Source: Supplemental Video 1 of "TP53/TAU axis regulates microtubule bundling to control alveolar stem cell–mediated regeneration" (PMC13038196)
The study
The authors culture alveolar type 2 cells (AT2s, small cuboidal stem cells of the lung) purified from mice, and study how cell shape and the cytoskeleton behave as AT2s differentiate into alveolar type 1 cells (AT1s, the large, very thin cells lining the alveoli).

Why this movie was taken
It is part of the basic description of a new 2D culture, in which AT2s are plated on fibronectin to allow differentiation. Live imaging started on culture day 3 and ran for about 72 h, probably on an incubator microscope with a 20x objective. Two panels appear to show the same field: left, a grey relief-like transmitted-light image; right, a grey-scale image that looks like fluorescence. The paper does not say what the right panel reports, nor the genotype. The printed clock runs from 00:00 to 70:00, read as hours:minutes, about 2 h per frame over 36 frames. The scale bar length is not given.

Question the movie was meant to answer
How do the shape, spread and visible internal organisation of the cells change, if at all, over about three days on fibronectin?

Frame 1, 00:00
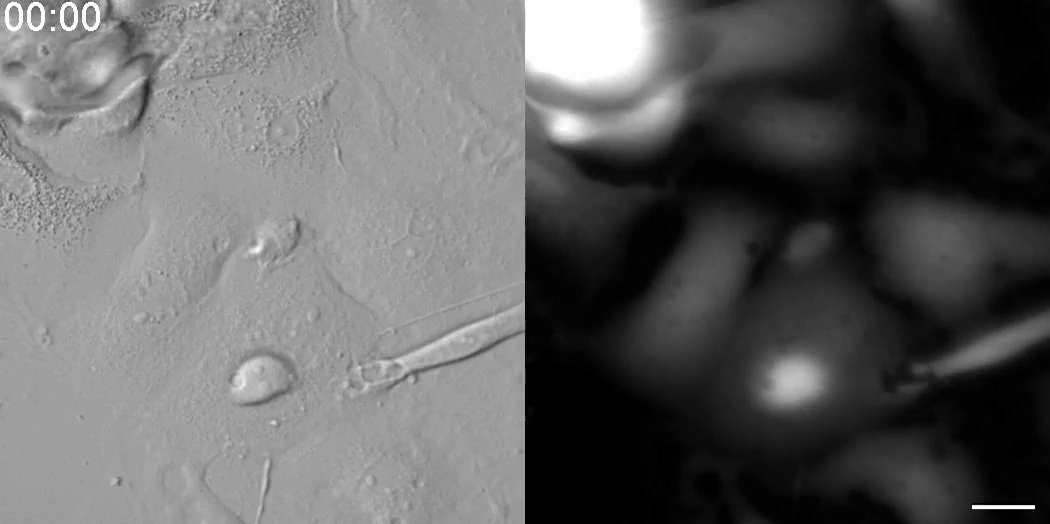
Alveolar type 2 cells normally sit as compact cuboidal cells in the alveolus, storing surfactant lipid in lamellar bodies and serving as stem cells. When they become AT1s, they flatten into broad sheets thin enough for gas exchange. On fibronectin, integrin adhesions linked to actin probably help drive that spreading, and the movie asks how far shape and internal organisation change from culture day 3 onward.

Flattening is already well advanced in much of this field. Several cells cover wide areas with low relief, their margins so thin that they almost vanish in transmitted light, while granules or vesicles are densest in the cells near the thick cluster. Those could include surviving lamellar bodies, but nothing here identifies them. The cluster remains tall and compact, one smooth domed cell sits within or on top of a spread neighbour, and a slender spindle-shaped cell reaches in from the side. It could be a polarised epithelial cell or a contaminating fibroblast.

The unidentified signal is strongest in the cluster and dome and faint in the flat cells. Thicker cells would look brighter with any cytoplasm-filling signal, so this cannot yet be read as a difference in expression or cell identity.

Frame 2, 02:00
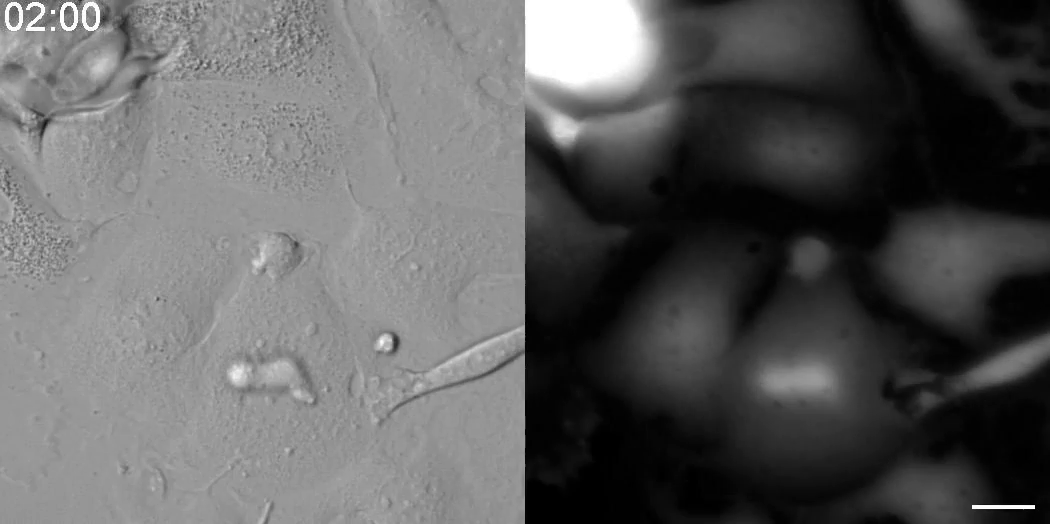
At the cluster's edge, a cell is turning from a tall body into a thin sheet. The thick rim seen at 00:00 has given way to a smooth, four-sided apron anchored at its corners, and the densely granular neighbour now lies farther out. Spreading like this probably combines actin-driven protrusion with new integrin adhesions on fibronectin, though one cell sliding out from under the cluster could look similar. The apron's signal is much weaker than the rim's, as expected if the same cytoplasm is thinned out, so it need not mean lower expression.

The domed body has stretched into a bar with a bulb at one end and a small foot at the other, while the broad cell beneath keeps its spread form. That favours a separate, motile cell lying on top, of unknown type; no cleavage furrow is visible. The spindle cell has reshaped its splayed tip without advancing clearly. Granules near the cluster look crisper, which focus alone could explain.

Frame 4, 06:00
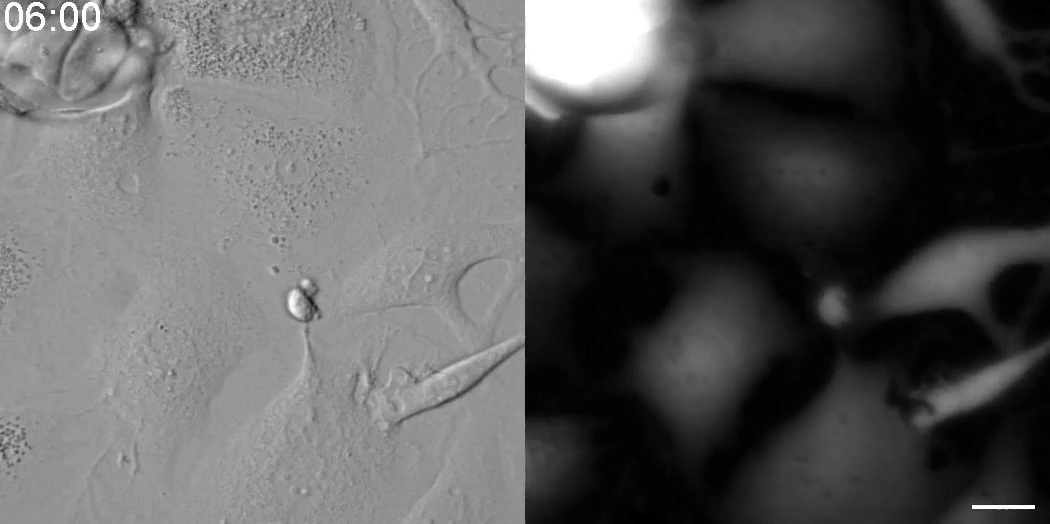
The broad cell that carried the bar is now moving away from its old apex and drawing out a tail. Its triangular body narrows toward a rounded body at the apex and ends, by 06:00, in a thin tether, as happens when actomyosin pulls a cell forward faster than its rear adhesions release. The rounded body could be a trailing piece of this cell or a separate cell stuck to it; it has become smaller and more compact. The bar vanished by 04:00 while its host stayed intact, so my reading of it as a motile cell is weaker: a loosely attached or dying cell washing off fits equally well.

The neighbour beside the spindle cell has also pulled in its margin, leaving an arch around an open gap. Already flat cells are thus still remodelling, not simply widening. A long cell at the field's edge holds rounded, signal-poor windows between thicker cords of cytoplasm, so some thin cells here are already open or extremely thin in places. Near the cluster, the apron has lost most of its relief, consistent with further thinning, and one granular cell's vesicles look more distinct and more scattered, though focus may contribute.

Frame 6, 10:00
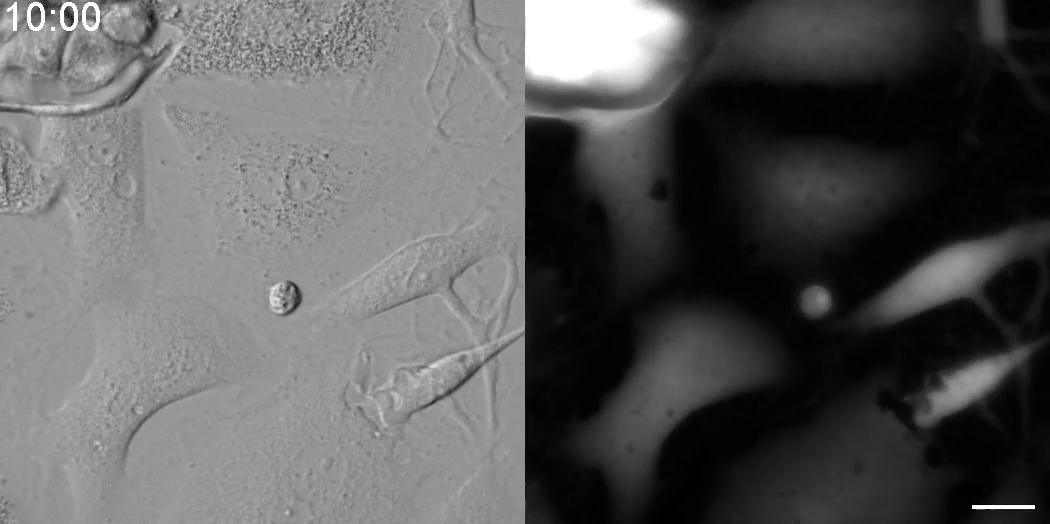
The flat cells are contracting and re-polarising more than they are widening. The broad cell at lower left first notches one margin by 08:00, then by 10:00 draws it into a long, smooth arc. Actomyosin tension between fixed adhesions typically produces such an edge. The neighbour above the spindle cell narrows into a tapered body with thin retained strands, probably by the same process.

By 08:00 the migrating cell has lost its tether and spread into a fainter sheet, while the rounded body stays put, smaller and rounder. That favours a piece left behind or a separate attached cell, of unproven viability.

The apron cell becomes a long strap with clear borders while its signal-excluding vacuole barely moves, so my reading of steady thinning was too simple: it is now reshaping around a fairly stationary body.

A compact granular cell beside the strap, absent at 08:00, shows almost no signal. Thickness alone therefore cannot explain the signal; this cell may lack the label, perhaps as a contaminating macrophage.

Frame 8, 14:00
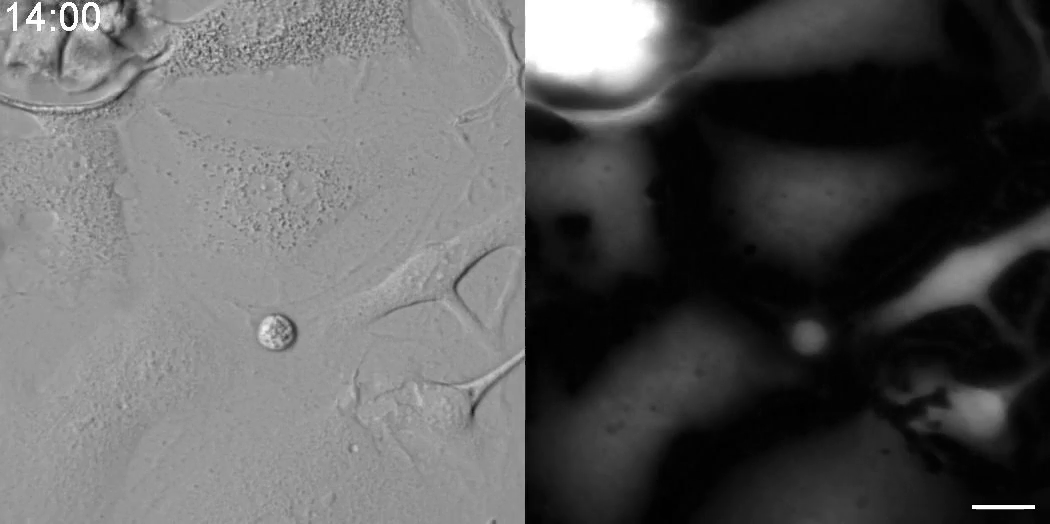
The flat cells are switching between contracting and spreading within hours. The lower-left cell loses its sharp concave edge and becomes a flatter, fainter sheet by 14:00, so the contraction at 10:00 was temporary, probably because local tension or adhesion changed. The strap cell likewise broadens away from its free margin into a granular sheet, reversing its narrowing. Its supposed vacuole stays put as that margin reaches it, so it may instead be something attached at the cell's edge. On its spreading side the sheet bends round a bay at 12:00, next to the unlabelled granular cell, and encloses it as a signal-free gap by 14:00.

The spindle cell finally commits to spreading: its body shortens by 12:00, then fans out around unlabelled material, leaving a thin, taut tail. Its lower relief shows that spindle shape was not a fixed identity, though it still cannot separate epithelium from fibroblast.

The unlabelled granular cell travels past the strap by 12:00 and is gone from view by 14:00, fitting a motile macrophage or a loosely attached drifter. The rounded body shifts and enlarges slightly while keeping its signal, so it is not firmly anchored; swelling or recovery are both possible.

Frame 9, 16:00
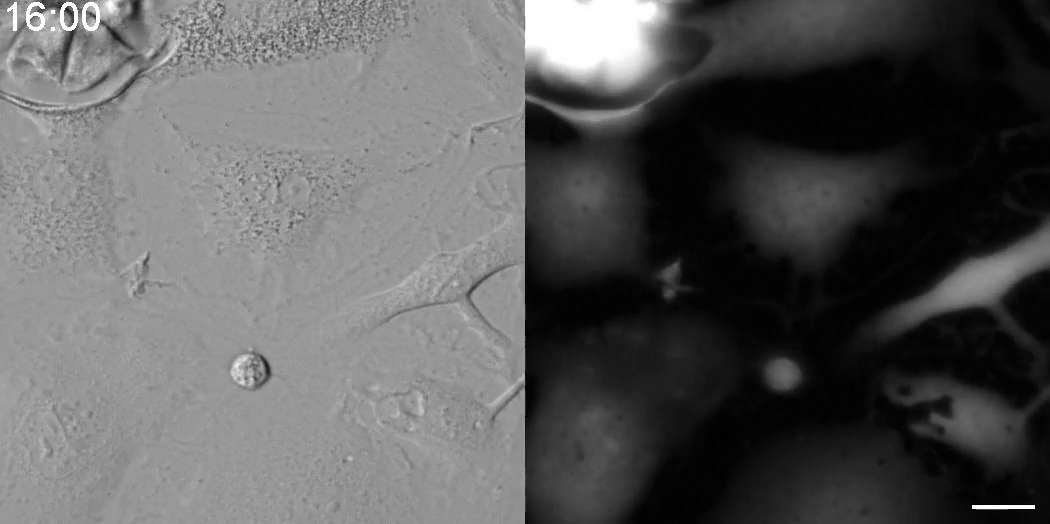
The spindle cell keeps flattening while the central granular cell draws inward, so neighbours on the same substrate are still in opposite phases of remodelling. The spindle cell's compact, bright body becomes a broader, more evenly labelled sheet, as expected when the same cytoplasm thins; it flows around the unlabelled patches but keeps its tail, so rear adhesion persists. In the central cell, granules gather around the smooth, nucleus-like centre and the signal strengthens within concave margins, probably through cortical tension. Its thin outer lamella remains beyond that thicker core, marked by a very faint arc tied to the body by a few faint struts.

The former strap cell fills the gap its sheet enclosed at 14:00, so that opening was transient. Its free margin meanwhile draws back past the vacuole-like spot, which no longer shows; something the cell had covered, or held at its edge, fits better than a stable vacuole in the cell body. An angular, labelled fragment appears near its corner, either shed cell material or debris that landed there.

The rounded body shifts again without spreading, intact but still only loosely held.

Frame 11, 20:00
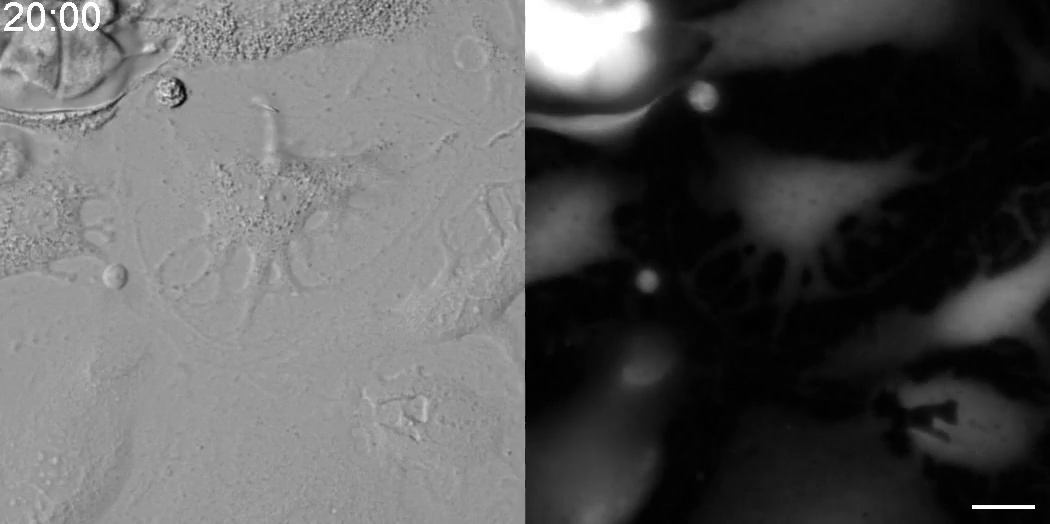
The central granular cell is pulling in while its attachment points hold. The faint struts that joined its core to the peripheral arc at 16:00 show as short fingers in relief at 18:00 and become thick, branching arms framing signal-poor windows by 20:00, so the outer lamella I inferred around the core was real. Contraction between persistent adhesions probably opens such windows and gathers cytoplasm into the arms, though arms growing outward are not excluded. The knobbed process above it has almost no signal, so it may be a separate unlabelled cell.

The former strap cell also retracts, leaving finger-like strands along its free edge. Meanwhile the tapered neighbour first lengthens, then loses its side branch by 20:00 and fans out a faint, broad front; the former spindle cell releases its tail and rounds into an oval sheet around the unlabelled patches.

The lower-left cell draws in to a clearer border with a brighter crescent, perhaps a ruffle or fold. The central rounded body is gone by 18:00, when a similar granular ball, also labelled, sits by the cluster; a drifting cell is plausible. The angular fragment gives way to a smooth ball, by rounding or replacement.

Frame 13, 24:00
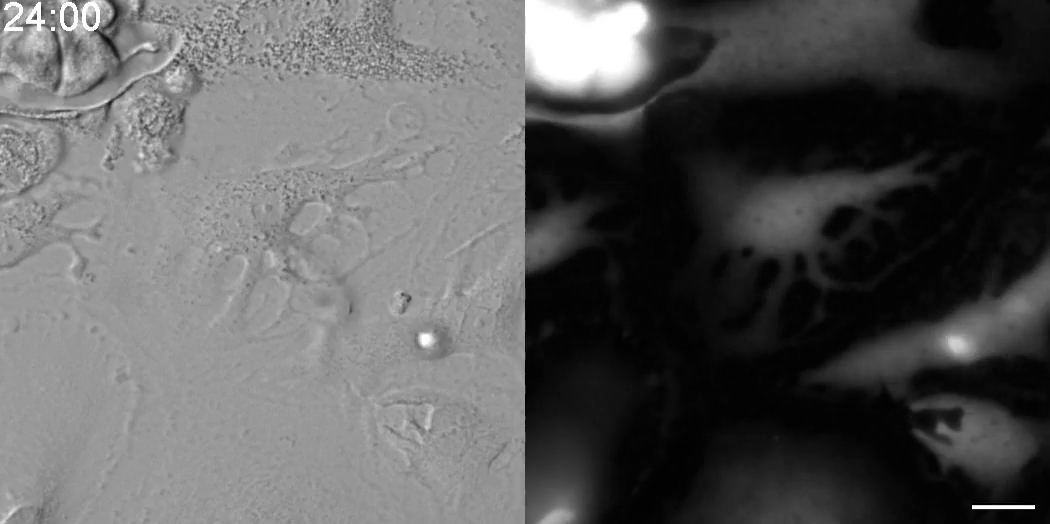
The central granular cell is hollowing out its margin while keeping its outer supports. By 24:00 the signal-poor windows are fewer and rounder, bounded by arms that join the thin peripheral arc, and thin cytoplasm has begun to veil those on one side. That framework fits a lamella thinning or tearing between persistent adhesions, with tension probably rounding the holes, better than independent arms growing outward. The granular sheet beside the cluster also opens a signal-free gap by 24:00.

The round granular ball by the cluster still carries strong signal at 22:00, touching a lobed, almost signal-free granular cell that has just appeared. By 24:00 a ball of the same form sits there without detectable signal. It probably died and leaked its label, or was replaced by a similar cell. A lack of signal therefore need not mean that a cell never had the label, and the lobed cell could be a macrophage or a dying cell.

The knobbed process above the central cell is gone by 22:00, and an unlabelled, folded process crosses its lower margin by 24:00. The former strap cell keeps retracting onto branched strands. The tapered neighbour turns its faint front into a long, labelled point, and the former spindle cell becomes angular. The lower-left cell's thicker part leaves view. The bright ball on the tapered cell is probably a loose or dying cell.

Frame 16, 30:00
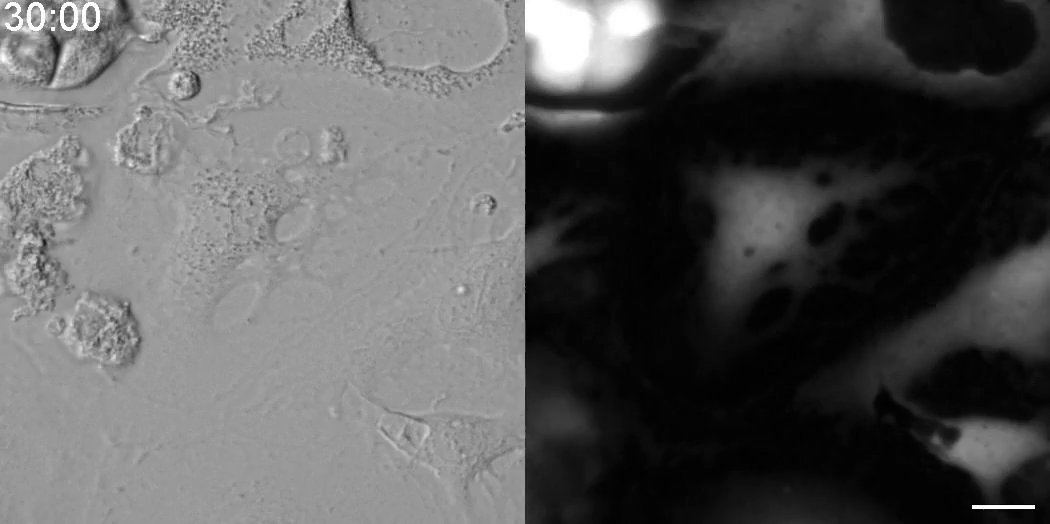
Contraction and re-spreading continue side by side, and the hole in the granular sheet beside the cluster fluctuates before it expands. This rounded, signal-free gap, already open at 24:00, is narrower at 26:00, much larger by 28:00 and scalloped by 30:00, more than three times its visible area at 26:00. Granules crowd its rim, fitting a thin region retracting under tension; an unlabelled flat cell filling the space is less likely but possible.

In the central granular cell, cytoplasm fills back between the lower arms by 26:00, then the body draws into a triangle with two main oval windows. Its long process and outer arc fade but can still be traced, so the framework thins without being lost, and not every window was a lasting tear. The tapered neighbour loses its ball by 26:00, narrows beneath an arched edge, then re-broadens by 30:00. The former spindle cell contracts into a brighter, concave-sided body.

Several thick, lobed granular cells with almost no signal gather near the cluster by 30:00. They could be a separate unlabelled population such as macrophages. The round ball that lost its signal is still present and still dark, however, so dead cells that have leaked their label remain an equal candidate.

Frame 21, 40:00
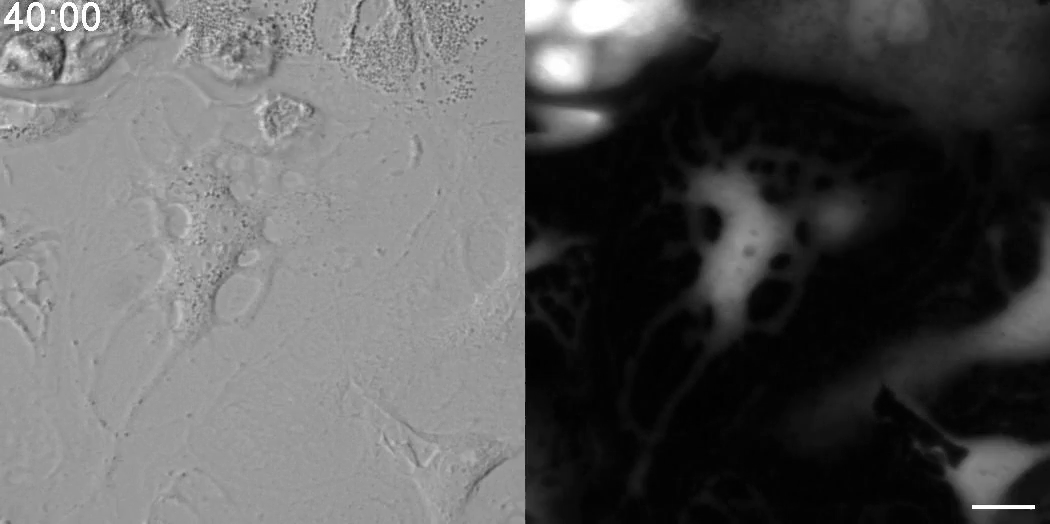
The central granular cell is retracting into a narrow core suspended on persistent arms. It draws out a tail by 34:00, gains windows along its upper and outer margins through 38:00, and by 40:00 is a narrower, stronger-signal body with two long, beaded tails. Actomyosin pulling a thin sheet off adhesions that hold probably drives this; the stronger signal fits the same cytoplasm thickening. A compact labelled patch beside it at 40:00 lies over a thin, sparsely granular sheet that is already there; the patch could be displaced cytoplasm or an overlying cell.

The former strap cell, partly back in view, now carries small polygonal windows among its strands, so a second cell is taking the same form.

The sheet beside the cluster reseals its large gap, narrowing it by 32:00 and filling it by 34:00, so that retraction was reversible. The tapered neighbour broadens by 36:00, then narrows and leaves a thin arc by 40:00, while the former spindle cell largely holds its shape.

Almost signal-free lobed cells change position and shape between frames, one spreading beside the central cell at 38:00 and gone by 40:00. That fits motile macrophage-like cells better than fixed dying clumps, though drift remains possible.

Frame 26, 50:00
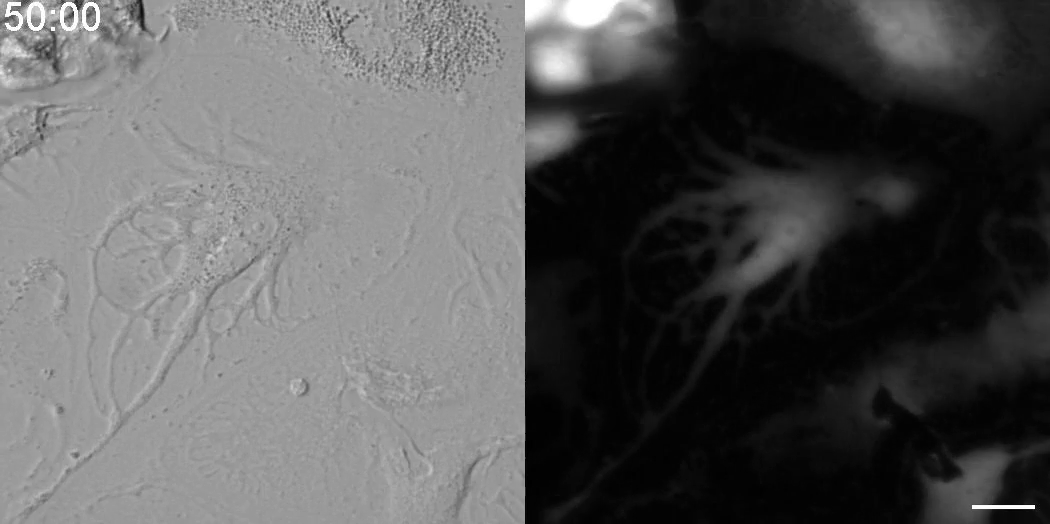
The central granular cell reverses its retraction and re-polarises. By 42:00 the compact patch beside it is gone and a faint sheet, partly present already at 40:00, extends from the body on that side. The loss of the patch cannot be credited to its spreading: another compact, bright patch without matching relief appears at the tip of the same side at 50:00, so overlying labelled bodies or brief folds remain possible. The sheet itself is continuous with the cell. As the body broadens at 42:00 its signal falls by about a third, as thinning would predict, and the core then shifts toward the broad side. On the opposite side, windows divide among branched arms within a peripheral arc, and the two tails give way to one dominant, cable-like process. Protrusion at one side, with actomyosin pulling against rear adhesions, probably explains this; the cable may be a bundled, tensed retraction process.

The tapered neighbour extends a scalloped sheet at 44:00, withdraws much of it by 46:00 and re-extends by 48:00, so its protrusions turn over within hours. Near the cluster, the granular sheet gathers vesicles into a dense band around a smooth centre as signal rises there, consistent with thickening.

Two unlabelled lobed cells lie on and below the central cell at 42:00 but are gone by 44:00, leaving crawling and drifting unresolved.

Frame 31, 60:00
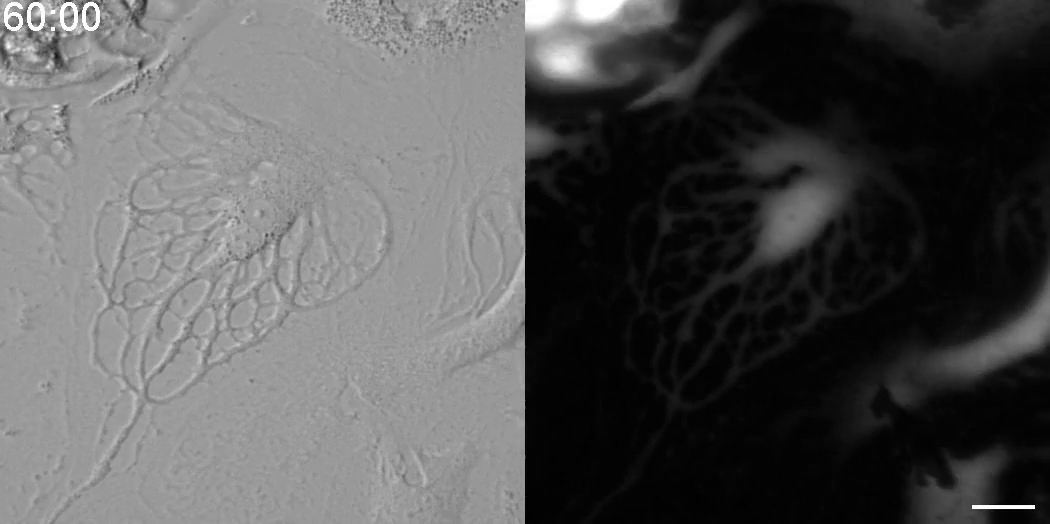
The central cell is reorganising almost its whole periphery into a mesh of cords around a compact, nucleated core. Its single dominant cable still stands at 54:00 but gains side strands, and by 56:00 it has divided into several that converge on one tail, so it was an intermediate rather than the stable retraction process I suggested. By 60:00 many small polygonal windows fill most of the space out to a sharper, continuous rim.

The order is informative in the sector that was nearly empty inside its faint arc at 52:00. Its rim strengthens first, arms with free ends and isolated specks of cytoplasm appear inside by 56:00, and the arms link up with one another and the rim by 60:00. Arms extending and fusing are therefore part of the process. They may grow across bare substrate or condense from a lamella too thin to detect; actomyosin could tense either. The thick body still carries most of the signal, and a slit opens beside it by 60:00.

A cell at the field's margin and one beneath the cluster also hold windows, so this is not unique to one cell. A compact bright patch over the central cell at 58:00 lasts one frame and is probably an overlying body. The tapered neighbour contracts from a diffuse sheet into a stronger-signal curved strap, while a labelled process emerges from the cluster and lengthens from 56:00. The granular sheet moves partly out of view. AT1 identity remains untested.

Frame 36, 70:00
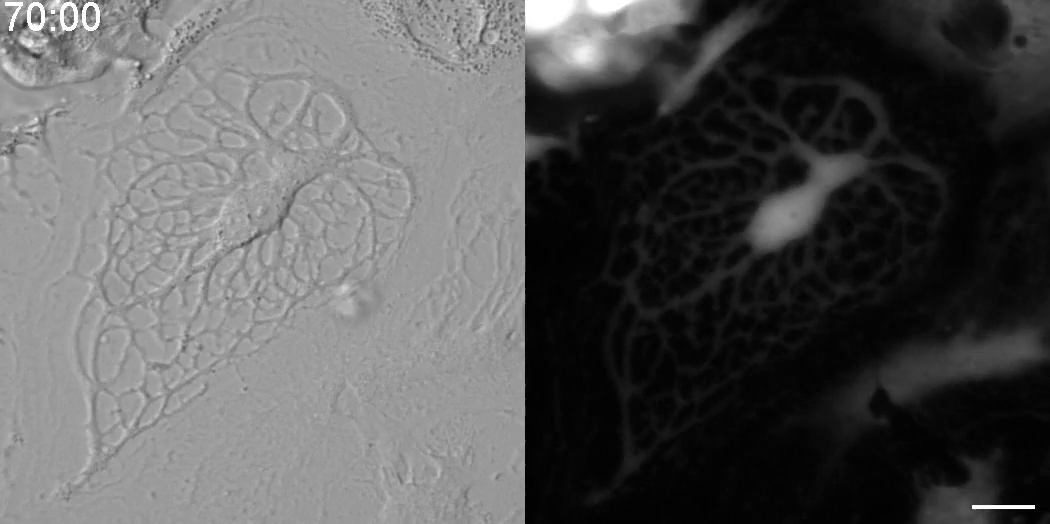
The central cell is extending its mesh outward, so this is spreading as well as retraction: its outline covers roughly 40% more area at 70:00 than at 60:00. Faint loops appear beyond the old rim at 62:00, almost empty inside; their borders thicken by 66:00, and cords then subdivide them, until by 70:00 the old rim is one strand among many inside a larger network. The sequence suggests that a very thin front advances first and that its cytoplasm then gathers into cords, although branching arms that fuse also contribute. Signal in many windows is no higher than over bare substrate, which means holes or films too thin to register. In endothelium, tunnels through thin cells open when actomyosin relaxes (PMC5490010), so strong contraction is not required.

The slit becomes a rounded window by 64:00, and its thick border thins as cords carry more visible signal, leaving a slender core. The mesh fills in toward the tail, whose free part is now short.

Elsewhere, the strap-like neighbour throws out a broad, rippled sheet at 64:00 and has withdrawn it by 66:00, returning to a strap without net progress. Over 70 hours, the central cell has gone from granular sheet to nucleated core with a wide cytoplasmic lattice. That departs strongly from cuboidal AT2 shape, but without markers it does not establish AT1 fate.

